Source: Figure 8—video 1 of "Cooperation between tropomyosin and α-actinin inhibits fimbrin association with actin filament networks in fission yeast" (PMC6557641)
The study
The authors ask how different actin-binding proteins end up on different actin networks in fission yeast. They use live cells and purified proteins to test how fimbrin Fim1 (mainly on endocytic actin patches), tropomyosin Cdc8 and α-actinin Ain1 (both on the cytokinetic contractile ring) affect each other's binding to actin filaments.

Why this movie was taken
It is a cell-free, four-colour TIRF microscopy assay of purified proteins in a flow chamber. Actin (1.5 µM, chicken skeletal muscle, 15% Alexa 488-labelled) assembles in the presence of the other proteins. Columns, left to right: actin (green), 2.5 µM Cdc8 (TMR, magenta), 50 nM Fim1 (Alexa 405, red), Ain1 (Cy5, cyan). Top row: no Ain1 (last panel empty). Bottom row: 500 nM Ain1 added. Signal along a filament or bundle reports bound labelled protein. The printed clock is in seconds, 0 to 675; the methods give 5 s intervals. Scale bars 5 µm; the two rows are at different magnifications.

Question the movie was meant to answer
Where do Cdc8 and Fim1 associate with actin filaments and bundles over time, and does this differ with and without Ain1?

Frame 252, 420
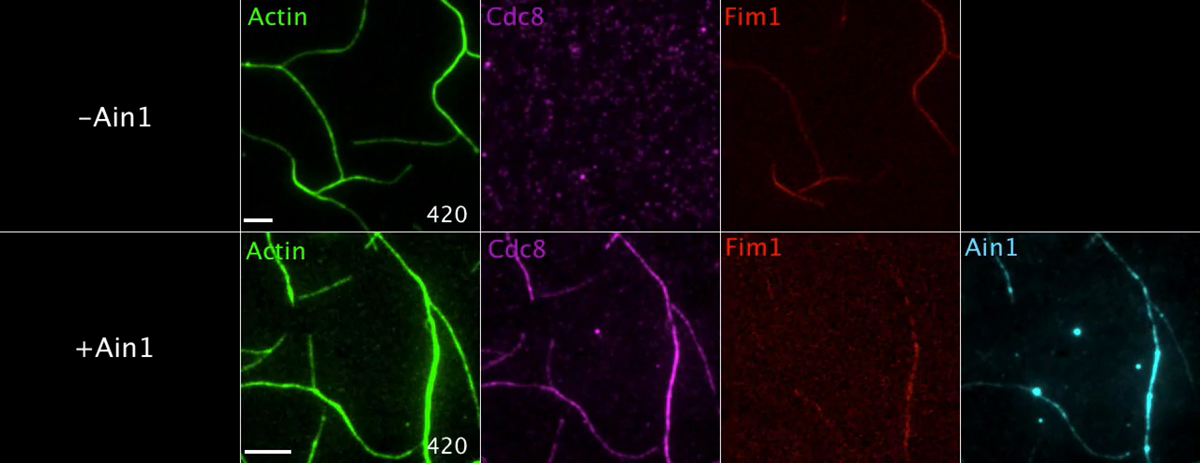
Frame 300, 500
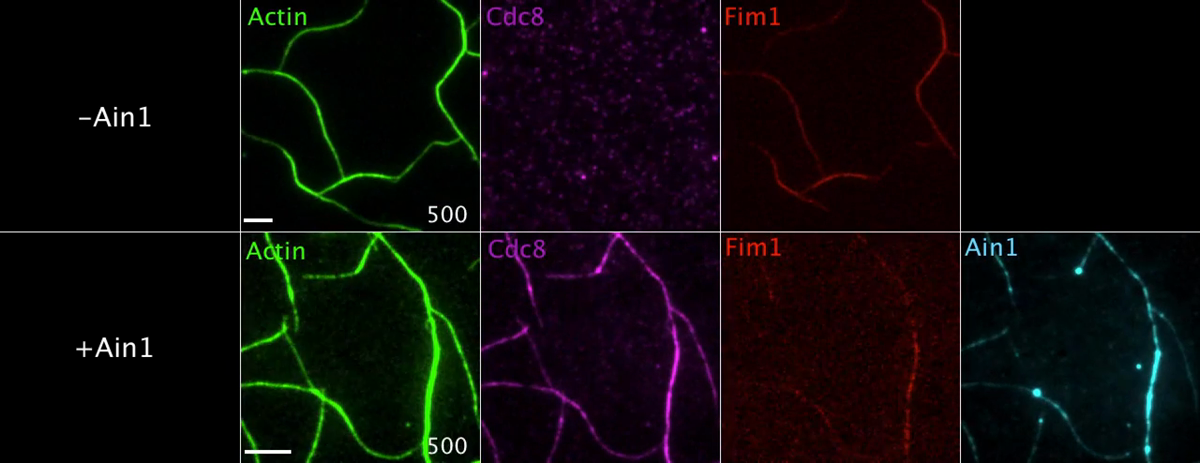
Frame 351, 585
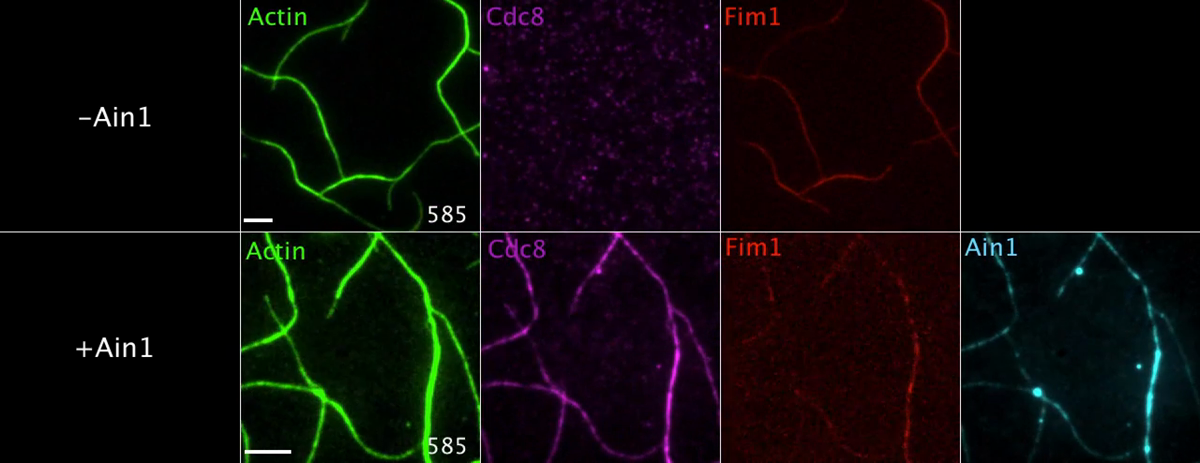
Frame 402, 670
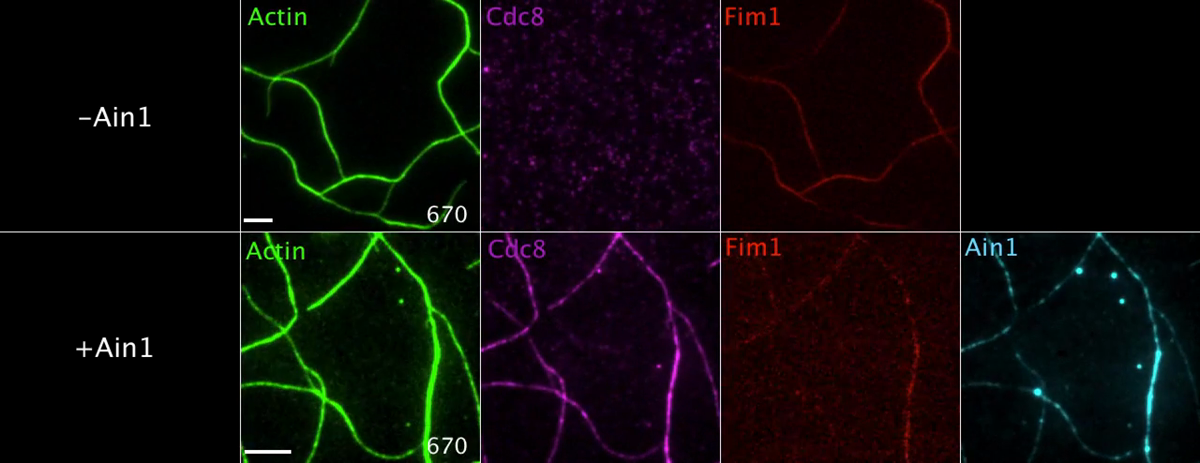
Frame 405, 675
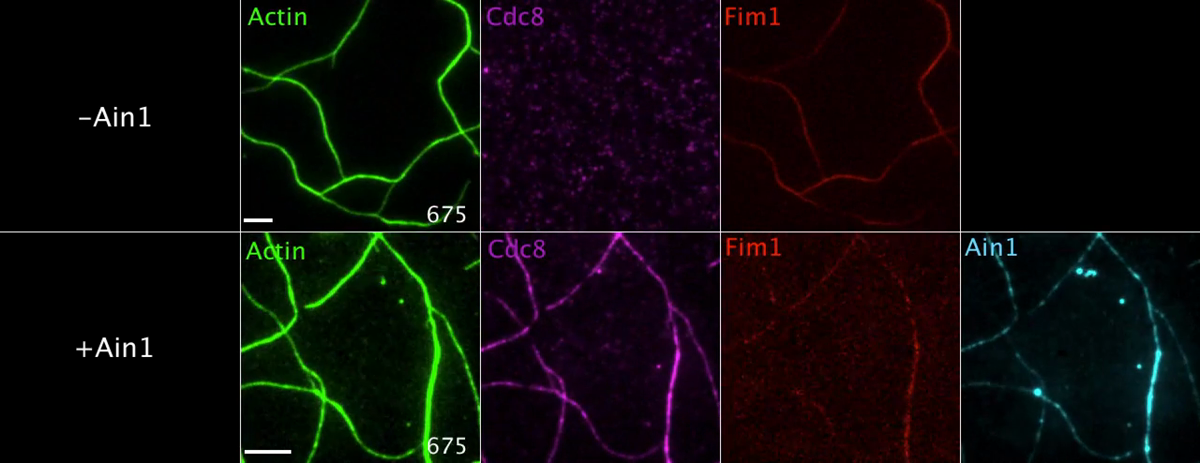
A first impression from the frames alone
A paired front advances steadily at about the elongation rate along a filament whose own tip does not grow. Seen: the bright stretch lengthens from about 4 to over 10 µm at roughly 40 nm/s while the dim tail shortens and the free tip hardly moves. Established: that speed is near barbed-end elongation at 1.5 µM actin; zippering of two existing filaments would usually be faster and jerky. Inference: a partner's barbed end may be growing along the tail toward its pointed end, held immediately by Ain1, giving an antiparallel pair that keeps its Cdc8. Growth guided along a coated template would be a way to thicken bundles without capturing whole filaments.

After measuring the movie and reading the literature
Oppositely pointing actin strands grow past each other
In one measured event, after an actin strand and an apparently oppositely pointing filament touch, each keeps growing along the other at about its normal speed, so the thickened stretch widens steadily in both directions; the source paper's own kymographs already plot this kind of event.

The reading cannot be tested directly here: there is no polarity label and no change of actin concentration. What follows rests on one event measured in full, with one partly measured repeat.

The first reader saw a bright stretch of actin lengthen along a dim filament whose free tip stayed put, and suspected growth along an antiparallel neighbour. The sight is confirmed and the reading is well supported, but the event is ordinary and of a kind the paper already plots.

Before contact there are two separate objects: a strand hanging from the upper filament and a free, mobile filament. The strand's end grows at about 35 nm/s, from only seven images. The mobile filament lengthens at about 29 nm/s. A dark labelling gap tells which end grows: it stays 3.6 µm from the left end while its distance from the right end increases at 26 nm/s, in 17 of 19 images. So the left end, later the motionless tip, behaves as a pointed end.

On contact, the overlap already available joins within about one 5 s image. After that the thick stretch widens slowly. One edge moves toward the free tip at 39 nm/s while total length stays 10.39 ± 0.10 µm, and the landmark stays fixed relative to the root, so nothing slides. A second, fainter edge moves toward the root at 33 nm/s, as expected if the mobile filament's barbed end grows along the strand. When the first edge reaches the tip, near frame 384, the tip begins to advance at 29 nm/s.

Some measurements fit less neatly. The speeds differ by up to a third. The strand is already about twice as bright as the tail, so it probably holds more than one filament. Ain1 follows actin within about one image on the outer half but lags or fits poorly near the contact; Fim1 also rises. The crosslinker is therefore inferred.

Figure 6-video 1 shows a similar V at 32 nm/s, though its total length was not constant. Both kymographs in Fig. 8, without and with Ain1, show the same V. In the passages read the authors use them to show which proteins bind bundles, not how bundles grow. Their 2017 paper already describes elongating filaments being bundled with two growing barbed ends marked, and a fascin study describes growing filaments as templates. Only the speeds and polarity reading for this event are left as new, which merits a low score.

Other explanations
1. Slow zippering of filaments that already spanned the tail: about 3%. For: the strand looks like more than one filament. Against: the tail was a separate mobile filament of single-filament brightness and the strand ended about 4 µm from the root; existing overlap joined within about one image; the front continues past the tip.
2. Sliding of the mobile filament along the strand: about 1%. Against: constant total length and a landmark fixed to ±0.05 µm from the root.
3. Static tip is a stalled or capped barbed end, parallel pairing: about 7%. Against: landmark polarity before contact and the second front. For: no polarity label, and the second front is a small step on a near-saturated strand.
4. Focus, bleaching, display or repeated-frame artefact: about 1%. The front is a sharp local step beside an unchanged tail, after repeats are removed.

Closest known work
PMC6557641 (source, opened): same assay and same V-shaped bundle formation in printed kymographs; the growth mechanism is not stated in the passages read.
PMC5404920 (Christensen 2017, opened; text and legends only): Fig. 5E is 'Kymographs of elongating actin filaments bundled by Fim1'; Video 3 marks 'two distinct F-actin elongating barbed ends'. Same: filaments elongate while being bundled with Cdc8 present. Differs: Fim1 strips Cdc8, while here with Ain1 Cdc8 stays.
PMC9479110 (fascin, opened): early crosslinking aligns growing filaments as a template for continued bundle assembly. Differs: parallel bundles, elongating at about half the single-filament speed.
PMC9478642 (T-plastin, abstract opening only, a check, not opened): structural background for crosslinking both polarities.
Left as new: only the speeds and the polarity reading for one Ain1 event.

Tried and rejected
The first tracing leaked along the panel border and cut the mobile filament at the 'Actin' label, giving a false strand rate (-3 nm/s) and mobile rate (16 nm/s); redone with border, early frames and label excluded. Single-frame two-step fits for the second front failed after t=108, so a per-position switch-time fit was used. Speckle correlation by end alignment did not settle polarity (lag 1: left 0.41, right 0.59, which slightly favours the right; lags 3-8: left 0.13-0.16, right about 0); the dark landmark did. The Cdc8-free gap at the mobile filament's ends (0.43 µm right, 0.16 µm left, 12 images) agrees with a growing right end but is weak because channels may not be simultaneous. Not run: actin-concentration series and polarity labelling (not possible from the movies); front speed in Figure 5-video 1.

